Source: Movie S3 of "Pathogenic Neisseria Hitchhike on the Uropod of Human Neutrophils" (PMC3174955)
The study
The authors mix Neisseria gonorrhoeae or N. meningitidis with neutrophils (PMNs) freshly isolated from human donor blood, and study how the bacteria and the cells interact, using live imaging and electron microscopy. A crawling PMN is polarized: the paper calls its front the pseudopod and its rear the uropod.

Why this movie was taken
To follow bacteria and a PMN together in living cells, complementing electron micrographs of fixed cells. The bacteria are N. meningitidis FAM20 (wild-type, piliated), stained with DyLight 488 NHS ester (green). The PMNs are stained with Lysotracker (red), a dye for acidic compartments, used here only as contrast and not to identify lysosomes. Hoechst 33342 marks cellular DNA (blue). Left panel: grey transmitted-light view, apparently phase contrast; right panel: merged fluorescence of the same field. 100x oil objective; fluorescence at 0.1 Hz (one image per 10 s); 40 frames, printed clock 00:00 to 06:30 (min:s). No scale bar is visible in the frames supplied.

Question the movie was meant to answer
Where are the green bacteria relative to the PMN, and does this change over time as the cell moves?

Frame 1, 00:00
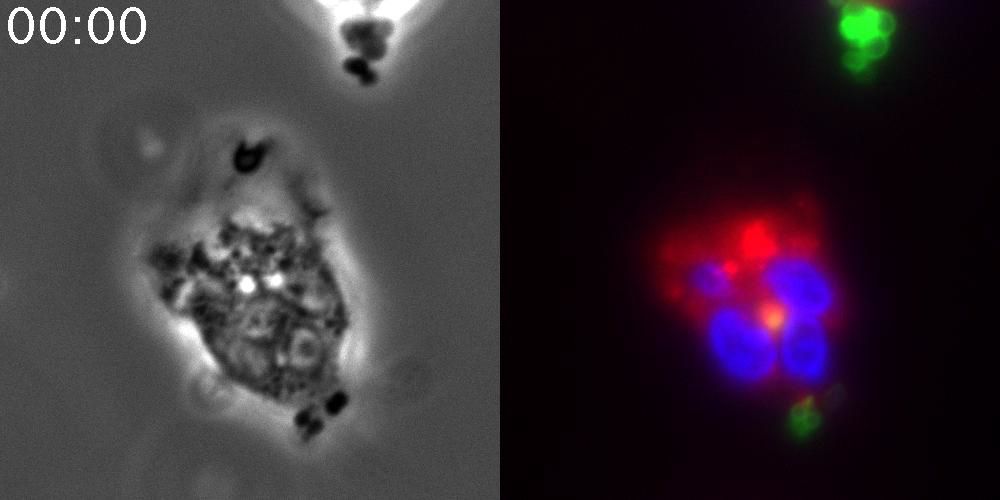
A human neutrophil lies among piliated meningococci, which occur as pairs and small clumps. Neutrophils hunt by crawling: actin polymerization pushes out a granule-poor pseudopod, while myosin II contracts the rear and retracts the uropod. Bacteria that bind the surface may be engulfed into a phagosome, which then fuses with granules, or may stay outside and be carried with the membrane. Type IV pili can aid attachment to cells and hold bacteria together. The experiment asks where bound bacteria sit on this front-rear axis, and whether they shift as the cell crawls.

The cell already looks polarized. A smooth, organelle-poor zone, probably the pseudopod, caps one end; Lysotracker-rich granular cytoplasm lies behind it, then most of the Hoechst-stained nuclear lobes, in a body tapering to a narrow, probable uropod. Dark diplococci cluster at that tip, and at least one group carries DyLight, so bacteria are already at the presumed rear. How they got there precedes the movie. A spot between the lobes combines Lysotracker and apparent DyLight signal, possibly an ingested bacterium, though widefield overlap could mimic this. The dark body in the front has no clear DyLight signal, so I cannot call it a bacterium. A brighter bacterial clump lies ahead, beside what is probably another cell. Movement is not yet shown.

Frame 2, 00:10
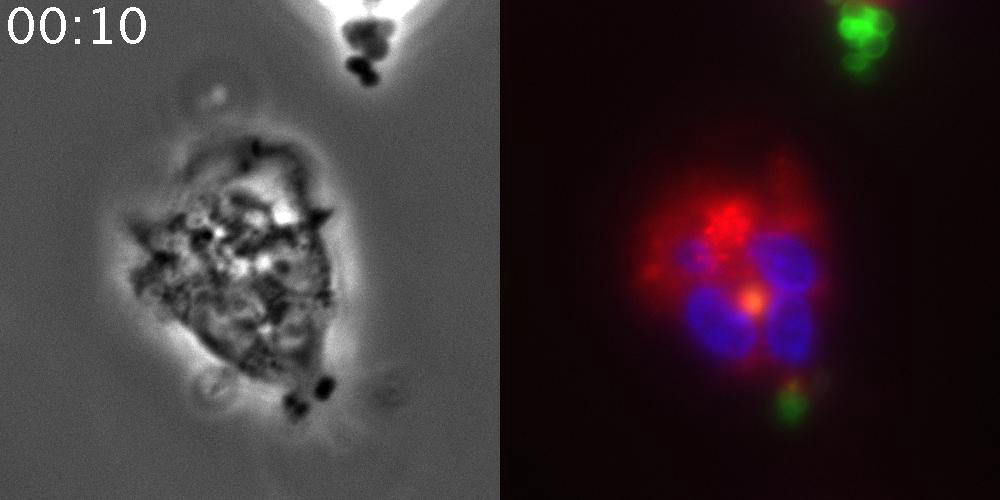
The neutrophil is crawling, and the bacteria at its rear come along. In 10 s the nuclear lobes and Lysotracker-rich cytoplasm shift forward and slightly to one side, while the bacterial clump ahead stays put, so this is cell movement rather than stage drift. The leading edge barely advances. Instead, granules move into the formerly clear front, so the body is catching up with its pseudopod, probably pushed by myosin II contraction behind.

The rear diplococci, including the DyLight-labelled group, move the same way but only about two-thirds as far as the nucleus, and remain last. This supports attachment to the uropod, though not whether they are adherent or pulled on a short membrane tether. A very faint, out-of-focus shadow lies just beyond them; it may be thin membrane or debris.

The compact dark body in front has given way to a curved ridge, with pointed projections on both flanks; it was therefore probably a membrane fold or ruffle, not a bacterium. The mixed Lysotracker-DyLight spot travels with the lobes, consistent with an internal compartment but not proof.

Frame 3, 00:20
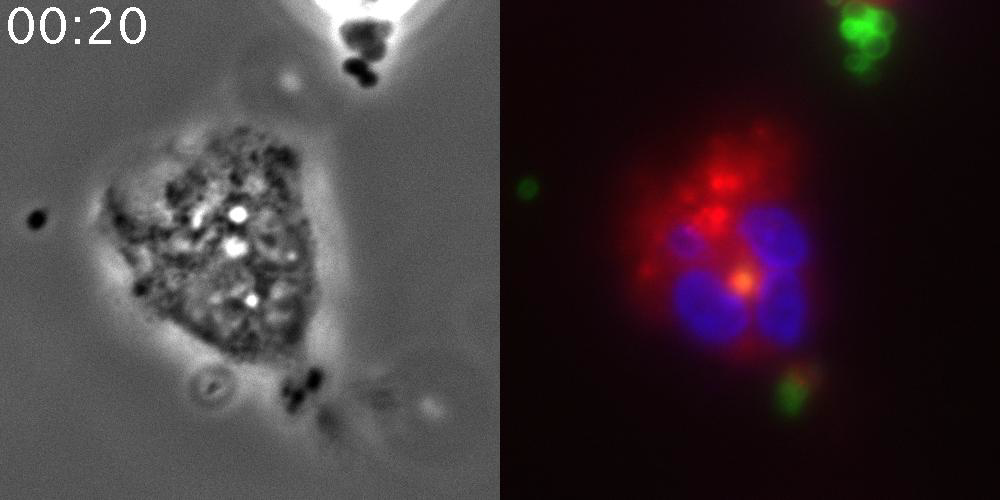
The neutrophil keeps advancing, and its cytoplasm now streams forward faster than its nucleus. The compact Lysotracker-rich cluster splits into two groups, the leading one displaced about twice as far as the lobes, and granules reach the front margin. The curved ridge has gone, and a smoother, granule-poor patch remains on one front flank. Rear contraction probably drives granules into space opened by loosening cortical actin; the smooth flank may be the next pseudopod, but one frame cannot show a turn.

The rear diplococci follow again, but by only about half the nuclear displacement, so the gap behind the body widens slightly. That lag favours a stretching uropod or thin membrane tether over rigid attachment to the body. Just beyond them the faint shadow is now two darker, blurred patches, probably thin membrane spreading out of focus at the rear while the front advances.

A DyLight-labelled diplococcus appears beside the cell without visible contact, probably drifting in from the medium. The mixed Lysotracker-DyLight spot keeps its place between the lobes, strengthening the case that it is internal.

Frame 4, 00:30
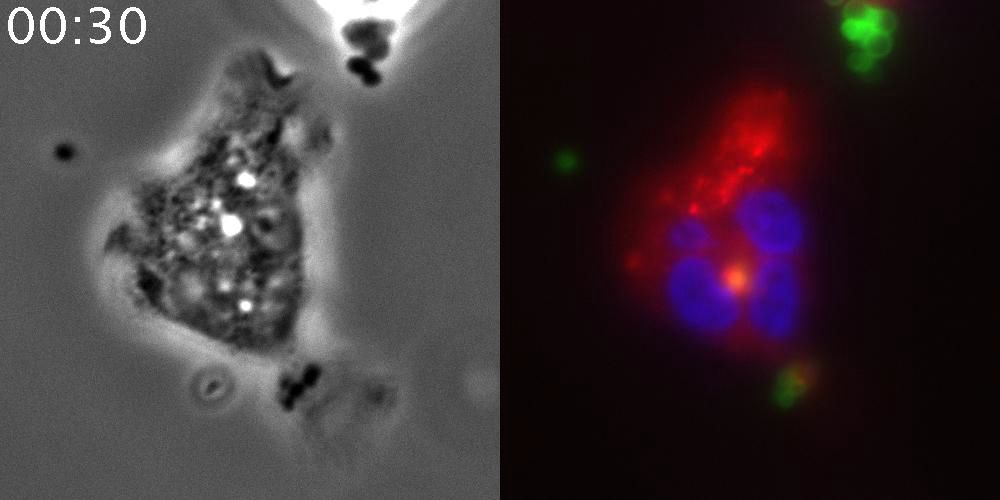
The neutrophil now pushes out a true pseudopod, and the front becomes the fastest part of the cell. In 10 s a blunt lobe with a dark, folded tip extends from the leading end, several times farther than the nuclear lobes move. Lysotracker-stained granules draw out into a streak along its base and diffuse signal fills it, so cytoplasm flows in as actin polymerization and rear pressure probably drive extension. The smooth flank I suggested as the next pseudopod has instead drawn in, leaving a concave side. The lobe reaches beside the forward bacterial clump without visible contact; chemotaxis is not shown.

The rear diplococci creep forward slightly, still behind the nucleus. The blurred patches beyond them have merged into a faint, textured area. It was not there at the start and is growing, so it is probably a second thin protrusion, spreading from the rear at the same time as the pseudopod, rather than trailing uropod membrane left behind. The diplococcus beside the cell travels far with no contact, so it is free. The mixed spot stays between the lobes.

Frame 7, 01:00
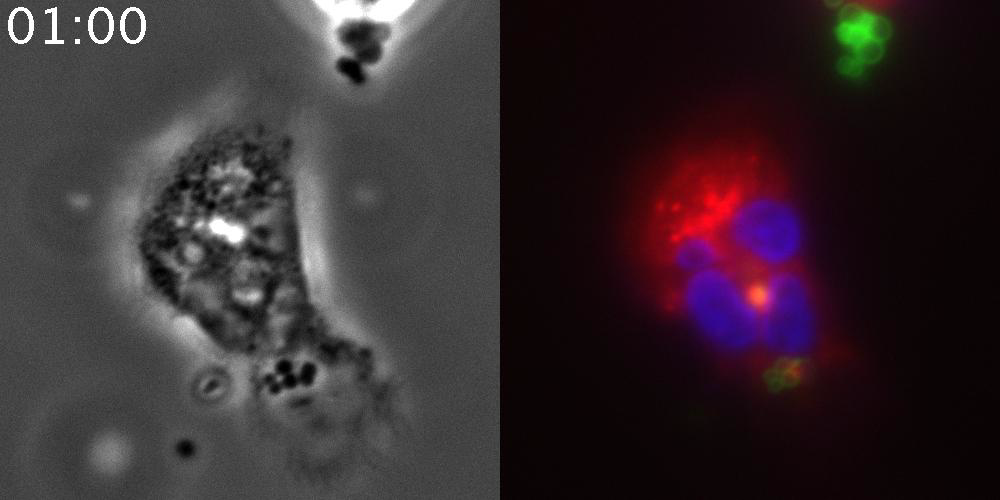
The neutrophil abandons its pseudopod and begins shifting its contents rearward. The lobe first fills with Lysotracker-stained granules almost to its tip, then draws back well behind its former reach, fastest in the last 10 s, and the granules gather again beside the nucleus. The nuclear lobes follow backward, while the ringed particle beside the cell stays fixed, so this is not drift. Probably actin assembly at the front failed and cortical contraction pulled it in.

Meanwhile, the faint patch at the old rear becomes a broader, ruffled, fringed sheet continuous with the body. It is spreading like a new pseudopod, suggesting polarity reversal, though the nucleus has not yet entered it.

The DyLight-labelled rear bacteria regroup but barely travel; the nucleus approaches them, closing the gap. They now lie where body meets sheet, so "rear" may no longer fit. The free diplococcus passes the flank without being captured. The mixed spot moves back with the lobes, again favouring an internal position.

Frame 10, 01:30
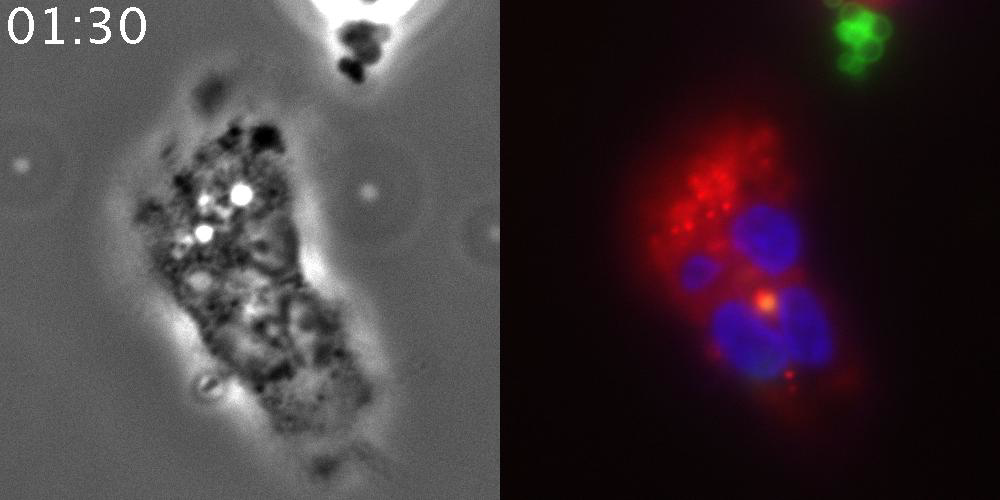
The neutrophil fills its new sheet with cytoplasm, so the old rear now behaves like a front, but only until about 01:20. Dark folds cross the sheet, fastest in the first 20 s, and dense granular body replaces them, although the outer fringe scarcely advances. The nuclear lobes and mixed spot shift toward it until 01:20, probably carried by cytoplasmic flow as local contraction relaxes, then move back toward the original front by 01:30, recovering a third to a half of that distance.

The reversal therefore stalls. Most Lysotracker-stained granules stayed at the original front and now edge outward again, and dark patches without DyLight signal, probably ruffles, form there. The cell lengthens as if two ends compete for actin assembly.

The body and nucleus move over the position of the bound bacteria. The sharp diplococci are lost within 10 s, leaving only faint DyLight signal overlapping the rearmost lobe, with small Lysotracker puncta beside it. They may lie above or below the cell, out of focus, or inside it; overlap does not prove uptake. The mixed spot still follows the lobes. The fixed ringed particle now touches the flank without being moved.

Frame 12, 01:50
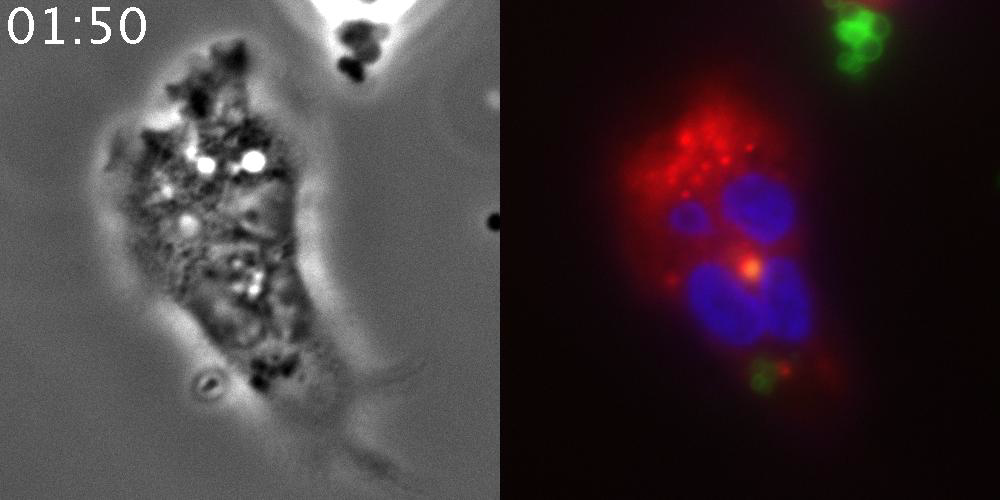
The neutrophil resolves the contest in favour of its original front, so the polarity reversal I proposed was only transient. Dark, jagged ruffles without DyLight signal build and push outward at that end, and Lysotracker-stained granules, nuclear lobes and the mixed spot all move the same way, while the forward bacterial clump and the ringed particle stay put. Actin assembly has probably regained the upper hand here, with myosin II contraction driving the contents forward. The opposite sheet empties and narrows into a tail with fine strands, probably retraction fibres still stuck to the glass.

As the nucleus moves off, the dark diplococci reappear behind it and their DyLight signal becomes distinct from the rear lobe. They have barely moved while the lobes moved away from them, so their earlier disappearance was mostly the body passing over them. They again mark the uropod base. A Lysotracker punctum still sits beside them, but this does not tell us whether they are inside or outside.

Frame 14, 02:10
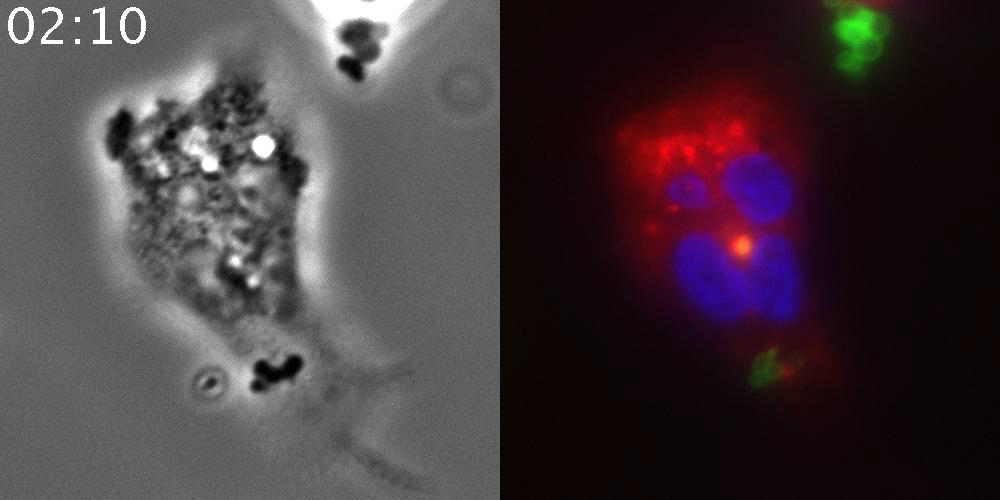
The neutrophil hauls its body out of the old rear while its front stalls, so it shortens and broadens rather than crawls ahead. The nuclear lobes and mixed spot advance together, and the thick body's rear edge advances further still, leaving a pale, thin tail. Myosin II contraction at the rear probably drives this. The central projection narrows, then draws back, and Lysotracker-stained granules spread sideways into a band. Dark patches without DyLight signal gather at both front flanks, probably as ruffles, so the returning front has not committed to one pseudopod.

The diplococci regroup into a short chain but hardly travel, and a clear gap opens between them and the nucleus. They now lie sharply outlined over the thin tail, supporting my reading that the body had passed over them. The diplococcus at one end of the chain carries very little DyLight, and the Lysotracker punctum overlaps or abuts that one rather than the brightly labelled members. It may sit in an acidic compartment or against a granule in the tail; widefield overlap cannot say which. The tail's fibres also stay in place, as expected if they are anchored to the glass.

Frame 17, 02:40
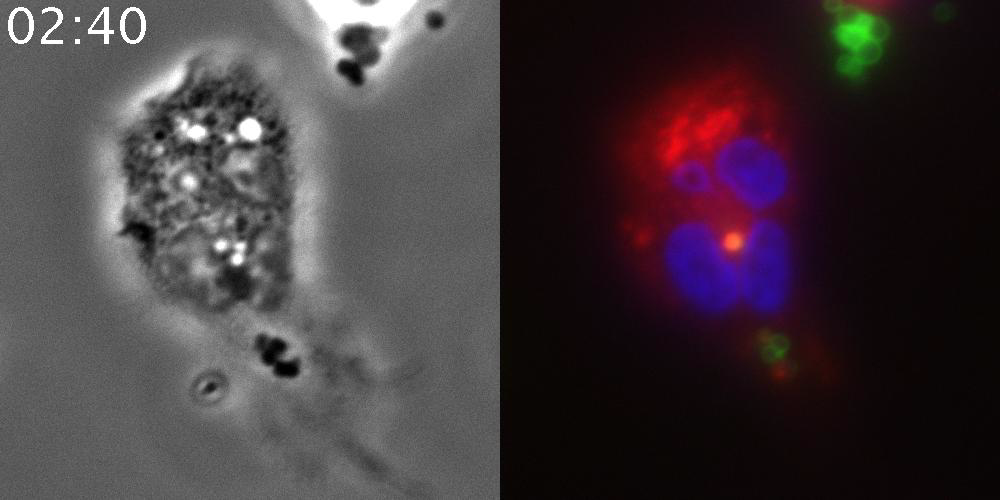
The neutrophil tidies its front and begins to pull in its rear, now bringing the bacteria along. The nuclear lobes and mixed spot move forward mostly in the first 10 s, then nearly stall. The diplococci keep following until about 02:30, travelling at least as far as the nucleus, so the gap behind the body narrows. This delayed catch-up fits an elastic attachment to a shortening uropod, probably drawn by myosin II, and weakens the idea of mere retention on glass.

The chain also folds and pivots into a tighter clump, swinging its weakly labelled end diplococcus to the back. The Lysotracker punctum hardly moves forward but stays against that hindmost diplococcus, so its association is with this one bacterium or the membrane around it, and the brightly labelled bacteria need not share its compartment. The tail's far strand stays roughly in place, probably still anchored.

At the front, one corner ruffle enlarges, then collapses; a dark fold appears farther back on that flank. Lysotracker-stained granules regroup near a rounded, blunt front, so cortical tension has probably suppressed the competing protrusions, but no strong pseudopod has formed.

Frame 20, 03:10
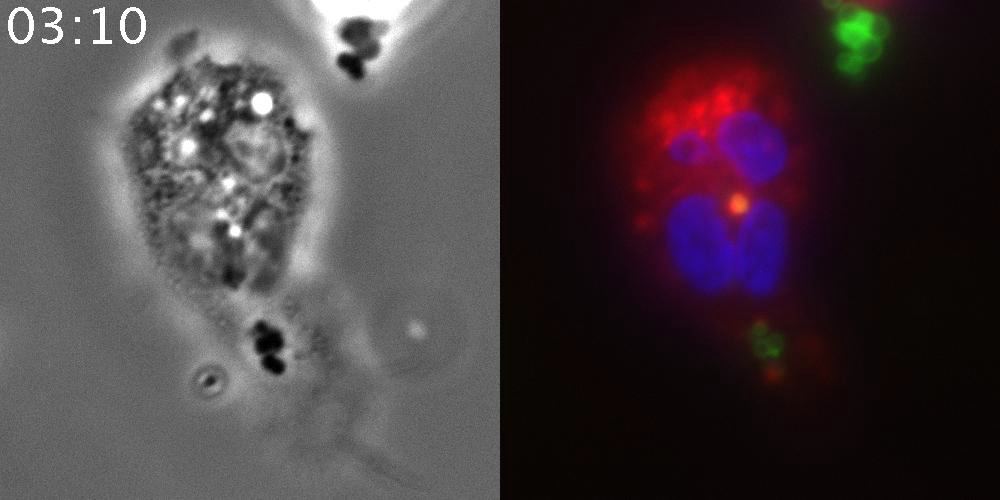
The neutrophil pulls its body forward again while its front margin hardly advances, so the cell becomes pear-shaped rather than extending a pseudopod. Nuclear lobes and Lysotracker-stained granules move frontward, mainly in the last 20 s, and the rear of the body tapers, probably squeezed by myosin II. A dark ruffle juts from the flank beside the forward nuclear lobe at 02:50, breaks into jagged folds by 03:00, then largely collapses. Actin assembly is probably still switching between sites without stabilizing one front.

The mixed Lysotracker-DyLight spot advances faster than the lobes, through the gap between them. It is therefore not fixed to the nucleus; cytoplasmic flow or transport along microtubules could carry this probable internal compartment.

The rear diplococci pivot and pack together but barely advance, so the nucleus draws away and the gap reopens. The catch-up seen earlier was not sustained, which fits a compliant, partly anchored uropod. The bacteria remain at its base, with the Lysotracker punctum just behind; enclosure is still unresolved.

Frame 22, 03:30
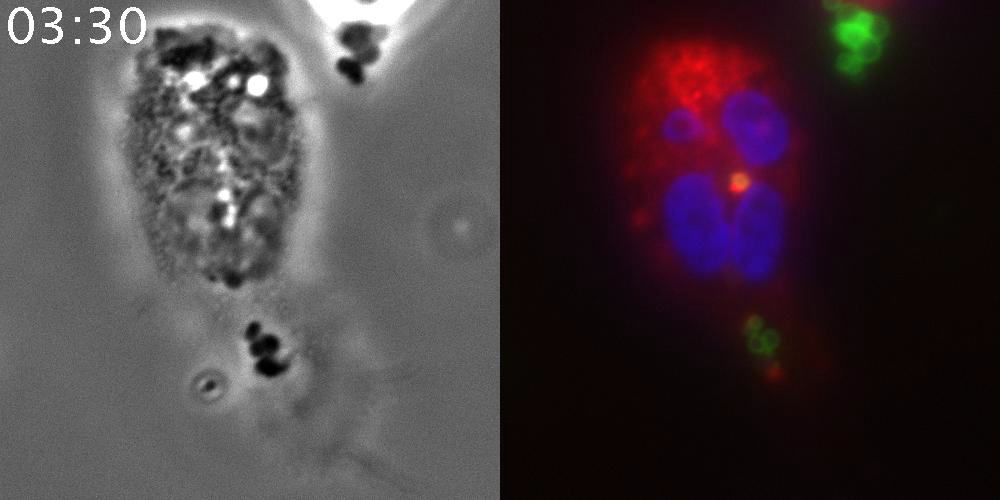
The neutrophil regains a productive front, and this time the margin itself advances instead of the body only catching up. The small ruffle at one front corner spreads into dark folds by 03:20, and by 03:30 the space around it has filled, giving a broad, blunt front and changing the pear shape into a longer barrel. The dark folds carry no DyLight signal, so they are probably actin-rich membrane, not bacteria. The front moves farther than the nuclear lobes, and the back edge of the thick body hardly moves, so the cell is stretching. Lysotracker-stained granules spread from a tight cluster into the new front, probably carried by cytoplasm flowing into it.

The mixed spot begins to resolve into two parts: by 03:30 its Lysotracker peak, which keeps pace with the lobes, lies just behind its DyLight peak, which moves about a third farther. It may therefore be a labelled bacterium with a separate acidic granule pressed against it, rather than one uniformly acidic compartment.

The rear diplococci pivot slightly but barely travel, with the Lysotracker punctum still beside them, and the gap behind the nucleus widens again. Forward force is apparently reaching the uropod weakly, perhaps because it remains anchored.

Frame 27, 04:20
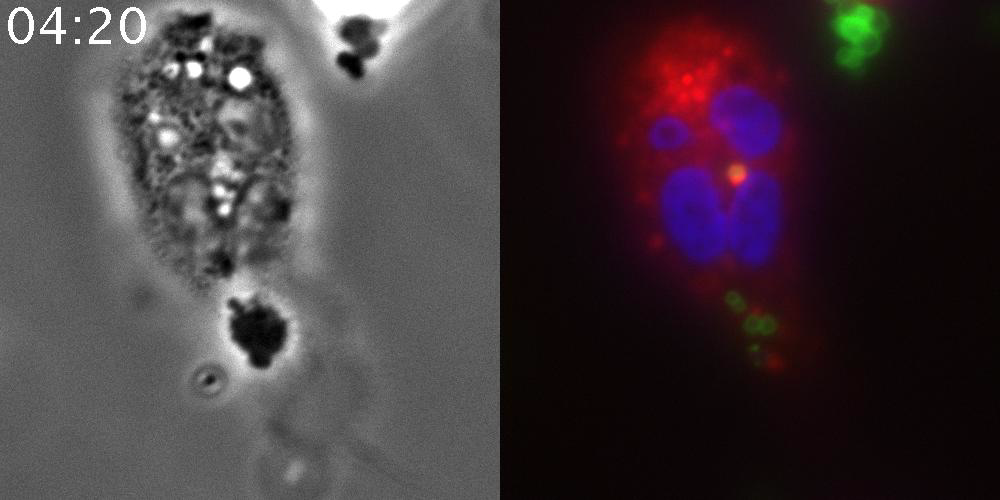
The neutrophil now draws its uropod together around the bacteria, while its front changes direction again. The corner ruffle swells into a sideways lobe by 03:50, then is absorbed by 04:10 as dark folds push straight ahead. The front regained at 03:30 was therefore not yet stable. The nuclear lobes nearly stall until 04:00, then edge forward.

At the rear, the diplococci catch up, mostly in the last 20 s, and the leading pair moves farther than the nucleus. Between 04:00 and 04:20 their chain becomes a thick, knobbly, phase-dense mass with a bright halo, yet DyLight shows only a few separate, somewhat spread-out bacteria. The extra material is therefore probably uropod membrane and cytoplasm heaped up by myosin II contraction, though unlabelled bacteria remain possible. The Lysotracker punctum also moves forward, supporting shared uropod movement. This strengthens attachment to the uropod, and membrane may now surround the bacteria, but internalization is not shown. A passing diplococcus at 04:00 is not visibly captured.

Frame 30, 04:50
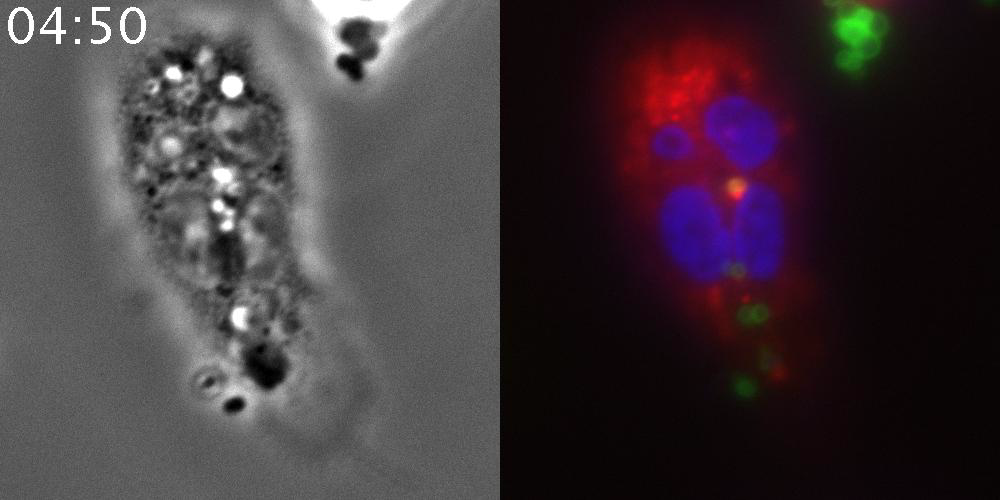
The neutrophil reverses its internal flow again, refilling the uropod and taking the bound bacteria under, over or into its body. The front ruffles flatten by 04:30 and the margin draws back; nuclear lobes and mixed spot then shift rearward together. From 04:30 to 04:40, granular cytoplasm and diffuse Lysotracker signal flow into the former gap behind the nucleus, probably because frontal cortical tension rose while rear contraction relaxed.

The phase-dense rear mass first elongates, then partly merges with this cytoplasm, leaving a smaller remnant. The clearest DyLight-labelled pairs now lie ahead of the remnant, supporting my view that much of it was heaped uropod material.

The leading pair advances into the notch between the rear lobes while the nucleus moves back, so this is not just the body sliding over stationary bacteria. The hindmost signal stays beside the Lysotracker punctum, which drifts rearward, so the group stretches apart. Internalization remains unresolved. Another diplococcus drifts in beside the uropod; its capture is not shown.

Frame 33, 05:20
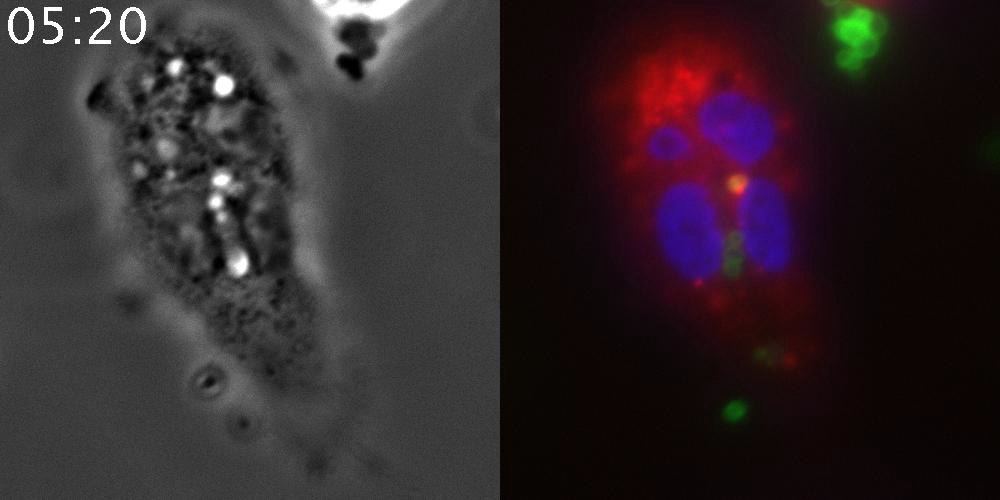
The neutrophil brings bacteria from its uropod toward its centre, now independently of crawling. The DyLight-labelled pair behind the nucleus starts slowly, then moves forward quickly after 05:00 to join the leading pair in a column between the rear lobes. The nucleus barely advances and these lobes part slightly, so neither body sliding nor bulk flow explains this well. A phase-bright body travels with the pair, perhaps a fluid-filled vacuole around or beside it. In neutrophils the centrosome usually lies among the lobes, so dynein could be hauling phagosomes inward along microtubules. This makes uptake more likely for these bacteria, but bacteria above or below the cell are not excluded. Little Lysotracker signal joins the column, unlike the mixed spot just ahead.

Granular cytoplasm replaces the dark uropod mass, confirming that it was mostly heaped cell material, probably relaxing as contraction eased. The hindmost DyLight signal stays with its Lysotracker punctum, so the bacteria no longer share one fate. The nearby diplococcus drifts away uncaptured. A corner ruffle appears, but the front gains little ground.

